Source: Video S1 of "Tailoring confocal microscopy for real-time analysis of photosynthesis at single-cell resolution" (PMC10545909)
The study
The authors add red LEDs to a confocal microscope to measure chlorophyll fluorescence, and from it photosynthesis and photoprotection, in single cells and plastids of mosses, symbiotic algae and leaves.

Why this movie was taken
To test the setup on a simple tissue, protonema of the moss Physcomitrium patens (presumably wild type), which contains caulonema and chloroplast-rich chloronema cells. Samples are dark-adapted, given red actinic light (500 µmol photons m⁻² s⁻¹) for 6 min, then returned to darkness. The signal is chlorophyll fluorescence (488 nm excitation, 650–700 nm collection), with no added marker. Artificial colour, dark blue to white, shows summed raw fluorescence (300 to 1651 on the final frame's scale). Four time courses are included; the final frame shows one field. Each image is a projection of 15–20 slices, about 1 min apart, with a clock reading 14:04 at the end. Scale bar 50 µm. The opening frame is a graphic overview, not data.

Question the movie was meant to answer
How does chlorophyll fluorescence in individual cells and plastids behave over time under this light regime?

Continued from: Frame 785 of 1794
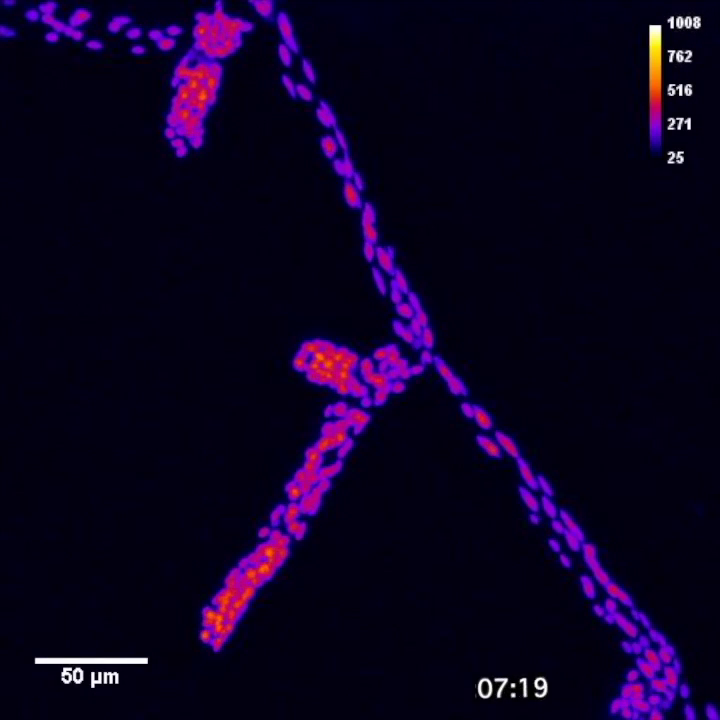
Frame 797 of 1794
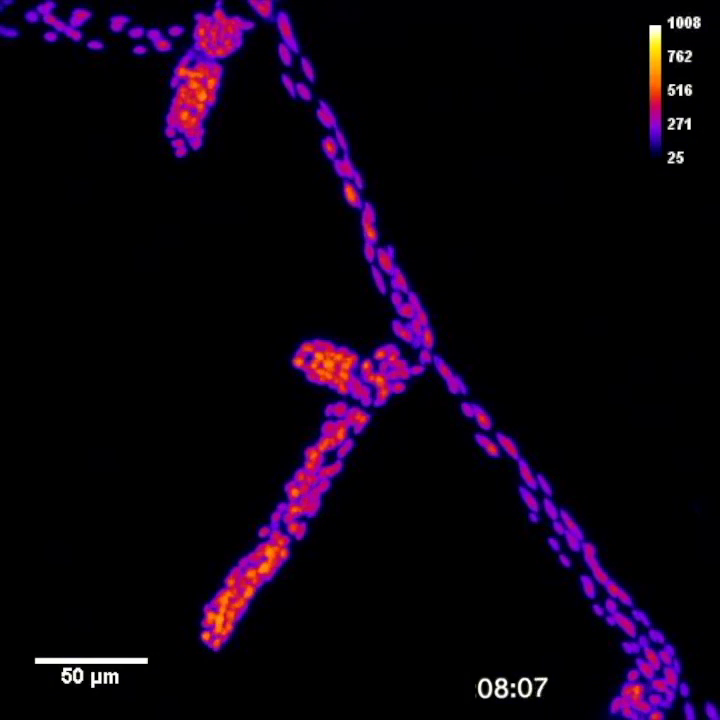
Energy-dependent quenching begins to relax in this second protonema. Chlorophyll fluorescence holds from 07:19 to 08:04, then rises in most plastids at 08:07 as the background falls to black. That puts light-off just before this image, six minutes after the first dimmed one, as in Part A. With electron transport stopped, protons presumably leak out of the lumen through ATP synthase, PSBS and LHCSR lose their activation, and antennae return less energy as heat. The lost stray red light would hide part of this gain, and plastids barely move.

The crowded, chloronema-like cells brighten by about a fifth, including the round-ended outgrowth and the branch tip. Axial, probably caulonemal, plastids above the junction gain as much, while those below it gain only about half that fraction. Their lumens may relax more slowly, but small gains are hard to see at low signal. Part A's straight filament also lagged before recovering, so the next images should tell whether this is delay or weaker recovery.

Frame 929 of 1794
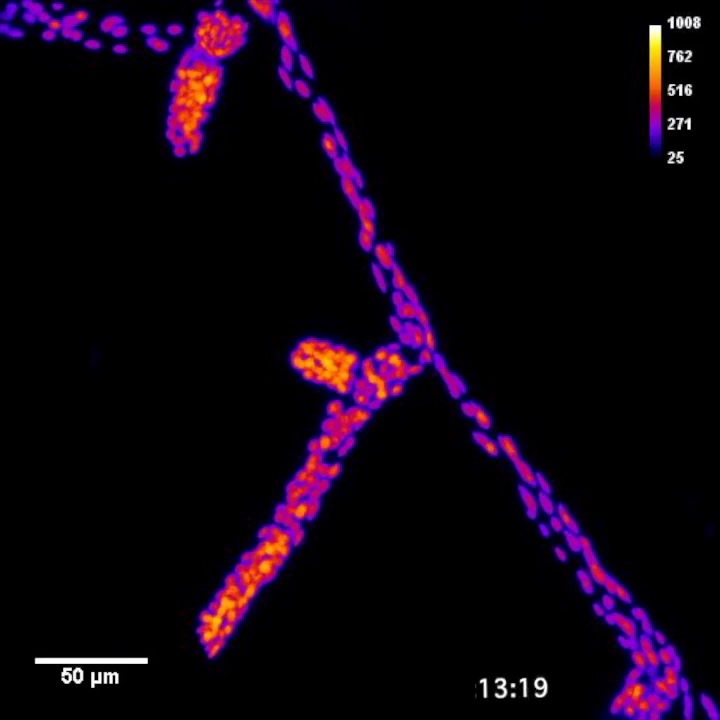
Quenching relaxes quickly but incompletely in both cell types. The crowded, chloronema-like cells gain most of their chlorophyll fluorescence between 08:07 and 09:07, reaching about 72–83% of their dark-adapted level, with little further net rise to 13:19. As in Part A, this fits the proton gradient collapsing and PSBS and LHCSR switching off. What is left, roughly a fifth to a quarter, may be zeaxanthin-dependent quenching or photoinhibition that does not reverse within these minutes, or partly bleaching and drift.

The axial, probably caulonemal, plastids below the junction gain more at the second dark image than at the first and settle near 75%. Their slow start was therefore mainly a delay, and relative to their own dark-adapted level they recover only slightly less than the branch. The weakest recovery, about 70%, is in the axial cells just above the junction.

Chloroplasts keep moving after the red light is off: those in the branch-base cell rearrange, and axial plastids slide, some closing gaps. Transport therefore does not need continuous red light, although the blue scanning laser may still contribute. Some small local brightness changes probably reflect this repositioning.

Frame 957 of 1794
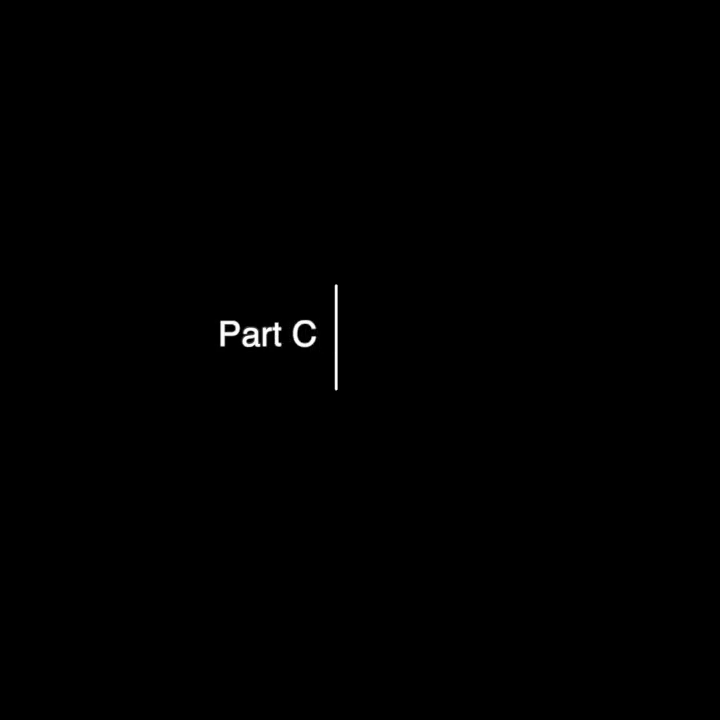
The chloroplasts finish this second time course on the recovery plateau, about six minutes after light-off. An updated image at 14:04 shows only slight plastid shifts in the outgrowth and branch, with no clear overall change in chlorophyll fluorescence in either the crowded or the axial cells. Most of the relaxable, lumen-acidity-dependent quenching has therefore probably already gone, and both cell types remain about a fifth to a third below their dark-adapted level. Zeaxanthin-dependent quenching or photoinhibition would reverse too slowly to register here.

Part A's straight filament dimmed at about this same clock time, but no filament here does so. A general late-dark response of protonemal chloroplasts is thus less likely, and my local depth-shift explanation gains some support.

The "Part C" card brings no cells yet. Across two fields, quenching rose and relaxed with similar timing, and recovery stopped short in most cells. A third field can test whether some sparse, probably caulonemal, plastids again lag or fall short relative to their own dark-adapted level.

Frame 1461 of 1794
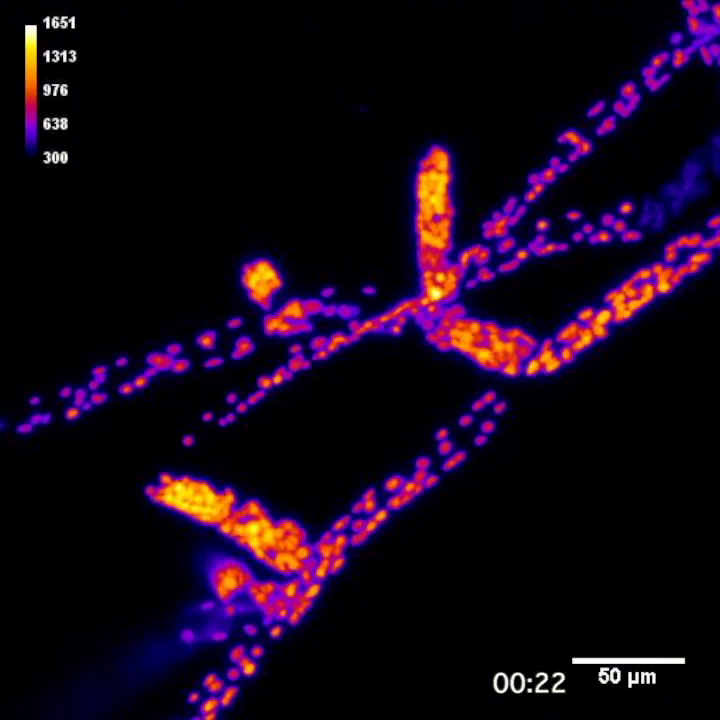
A third protonema has quenched and partly recovered in this interval. Chlorophyll fluorescence is nearly constant to 02:22, drops by about a fifth to a third at 03:01 and rises again at 09:01, so the red light again lasts six images. The crowded branches keep dimming; a round-ended outgrowth reaches about half its dark-adapted level. The axial, probably caulonemal, cells to the left and a small round cell on one of them instead rebound, the round cell from about 77 to 91%, before dimming again to roughly 60–75%. Lumen acidity may ease briefly as carbon fixation starts, though a depth change shared by these neighbours could mimic it. In darkness most cells peak within two images, some axial ones at 95%, then most slowly lose about a tenth to a fifth through drift, bleaching or renewed quenching.

The fourth field, Part D, now shows its dark state at 00:22. Long filaments with scattered, often elongated plastids are probably caulonema. Short branches crowded with chloroplasts appear to arise from them, and a small rounded cell beside the left filament is probably a young branch initial; dense packing makes these cells brightest without implying weaker quenching. The hazy filaments lie largely outside the slices and are poor for measuring NPQ.

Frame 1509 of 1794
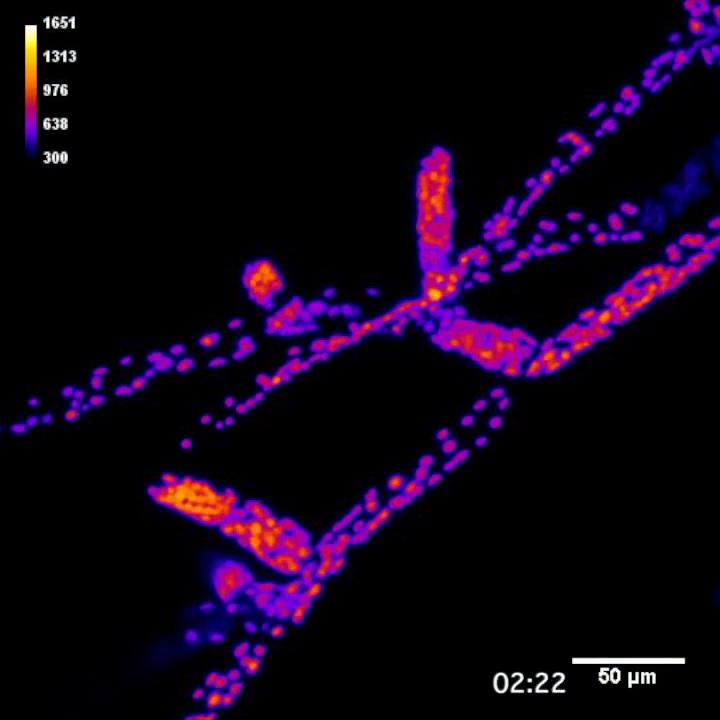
Energy-dependent quenching begins across this fourth field. Chlorophyll fluorescence changes by only a few per cent through the dark images, then nearly all chloroplasts dim together between 02:13 and 02:22. The timing resembles the earlier fields, so red light has presumably just come on, acidifying the lumen and activating PSBS and LHCSR, though no stray-light rise is visible here, perhaps because the display hides values below 300.

The crowded branches lose roughly a quarter to a third of their signal above that floor. The upright branch falls only slightly further than the lower branch, whose end and basal cells lose nearly the same fraction. The end cell remains brightest because it began brightest, so neither branch tips nor tight packing visibly weaken this first step.

The sparse, probably caulonemal, filaments dim by about a fifth to a quarter, so both cell types respond. Their smaller absolute losses do not show weaker quenching. A few of their plastids slide by micrometres, while the tightly packed ones largely hold their places as they dim, so movement is not the cause. The hazy filament at the lower left was already fading in darkness, so depth drift or bleaching affects at least that part.

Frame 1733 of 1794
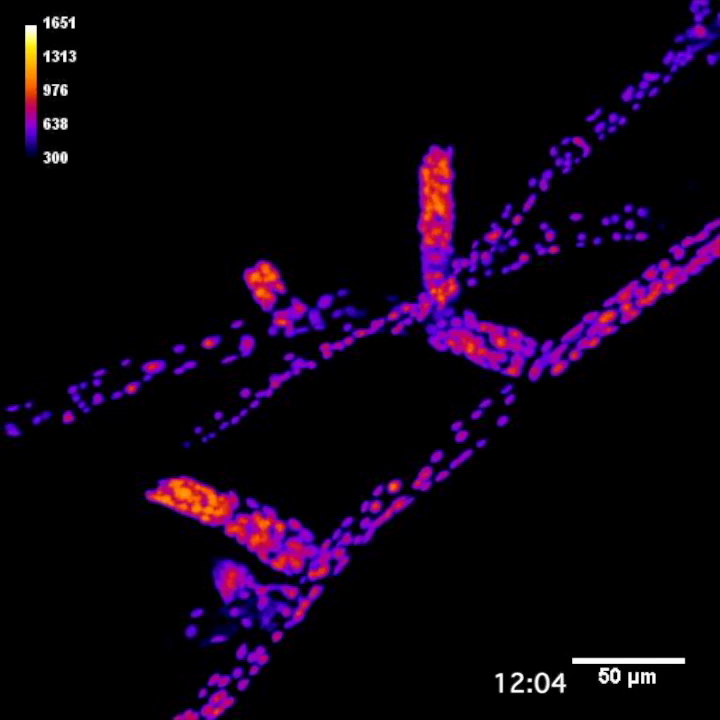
Quenching deepens and then partly reverses across this field. Chlorophyll fluorescence falls fastest by 04:10, most of the loss is complete by about 06:01, and only slow dimming follows until 08:19. The lower branch's end and basal cells fall side by side, to about two fifths of their dark-adapted signal above the display floor, so the end cell quenches like its neighbour.

The first brighter image comes at 08:22, which marks light-off six minutes after onset. The crowded branches then rise over three images, to about 10:22, and are nearly level by 12:04. That is about one image longer than in Parts B and C and the thick filament of Part A, but close to Part A's straight filament. The end cell regains roughly its 02:22 level and the upright branch slightly exceeds its own, both about a third below their dark state. Proton-gradient collapse and PSBS/LHCSR inactivation presumably drive the recovery; slower proton loss or zeaxanthin could stretch it.

Sparse, probably caulonemal, plastids recover unevenly; some look smaller and dimmer than at 02:22. Hazy filaments fade steadily and do not return, so a depth shift may be involved, and weaker caulonemal recovery remains unproven. Chloroplasts also rearrange, notably in the small rounded cell and the broad junction cell.

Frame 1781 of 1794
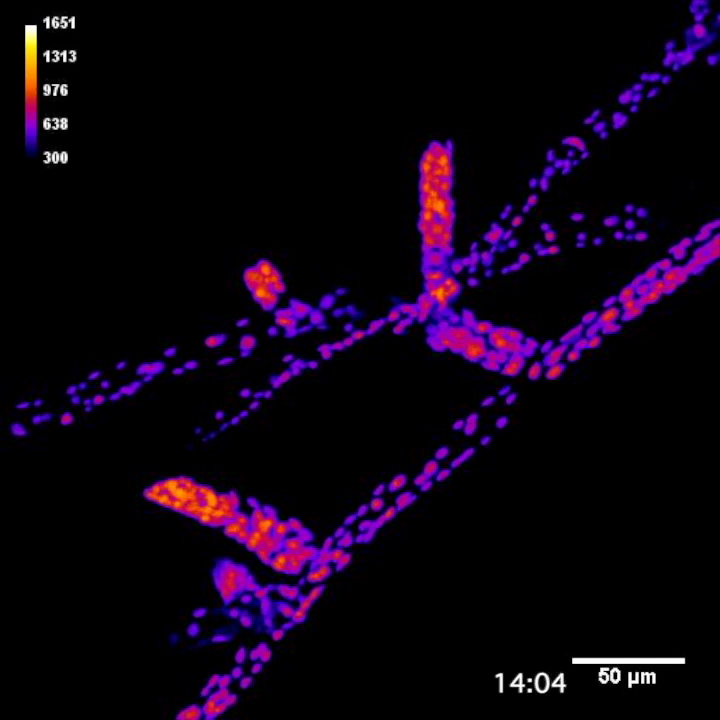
Quenching relaxation has levelled off. Between 12:04 and 14:04 chlorophyll fluorescence in the crowded, chloronema-like branches shows no further rise, and the lower branch's end cell remains brightest. Recovery here was thus essentially complete within about three minutes of light-off. Zeaxanthin-dependent quenching usually takes 10–60 minutes to relax (PMC13150299), so the rise more likely reflects loss of lumen acidity and PSBS/LHCSR activation. The crowded cells stay about 30–40% below their dark-adapted signal above the display floor. Persistent quenching by zeaxanthin, photoinhibition, bleaching and drift could all contribute to that shortfall.

Chloroplast movement continues in darkness: in the sparse, probably caulonemal, filaments, plastids slide mainly along the axis, some closing gaps and others separating. This is probably cytoskeletal transport. Several of these filaments dim slightly over the same minutes while the lowest one does not, which fits small changes in depth.

The cells imaged across these fields thus dim together in the light and recover partly and at differing rates. Sparse plastids quench much like crowded ones; their recovery ranges from nearly full to slight, so it is not a fixed property of that cell type.

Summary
In moss chloroplasts, chlorophyll antennae share absorbed energy between photosystem II chemistry, heat and fluorescence. From other work, strong light acidifies the thylakoid lumen, engaging PSBS and LHCSR, so more energy leaves as heat (NPQ).

In all four fields, presumably dark-adapted cells first held nearly steady fluorescence through three scans. Nearly all chloroplasts then dimmed at the first image after light-on: 02:20 (Part A), 02:07 (B), 03:01 (C) and 02:22 (D). Most cells then dimmed further, reaching roughly half to three fifths of their dark level in A and B and half to three quarters in C; D looks deeper, but its display hides the lowest counts. Six images later, at 08:20, 08:07, 09:01 and 08:22, plastids brightened as the light went off, and most recovery took two to three images. It was incomplete: typical plateaus were 80–95% in A's crowded cells, 70–85% in B and 55–75% in D, while C peaked at about 75–95% and then declined. Fast reversal fits collapse of the proton gradient; what remains may be zeaxanthin, photoinhibition, bleaching or drift. Plastids also moved throughout, without explaining the shared dimming.

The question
The movie answers this largely. Fluorescence is nearly steady in darkness, falls under red light and partly recovers afterwards, in crowded chloronema-like cells and in sparse, probably caulonemal ones, which quench by similar fractions. Frames 221–241, 597–653, 1069–1093 and 1461–1510 show onset; 379–509, 793–929, 1225–1357 and 1651–1781 show recovery. In the companion movie of an NPQ mutant, field fluorescence falls only about a tenth by the end of the light, so most of the drop here depends on NPQ.

Single plastids are resolved, but those that slide, overlap or change depth cannot be compared reliably. The display gives raw fluorescence, not NPQ, and minute-spaced images leave the fastest onset unresolved. No frame names the genotype.

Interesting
First, in Part C the left-hand axial cells and a small round cell dim, rebound for one to two minutes and dim again in continuous light, while the crowded branches do not rebound. Carbon fixation may switch on and briefly ease lumen acidity. Confidence is moderate, since neighbours share the pattern and a depth shift could produce it. Deeper stacks, or an inhibitor of carbon fixation, would test it.

Second, recovery differs along one sparse filament in Part A: its upper plastids regain nearly 90% of their dark level, while the lower ones stay near 55% for several images. Lumens may relax at different rates, or those plastids may have left the slices. Part D's branches also take about one image longer than B's, as Part A's straight filament does. Electrochromic-shift measurements of proton-gradient decay would help.

Third, plastids keep sliding along caulonema-like filaments after light-off. I am confident of the movement, but not of its trigger: P. patens chloroplasts can use both microtubules and actin (PMC4853393), and the 488 nm laser may stimulate them. Sparser scanning, and drugs against either, could distinguish these.

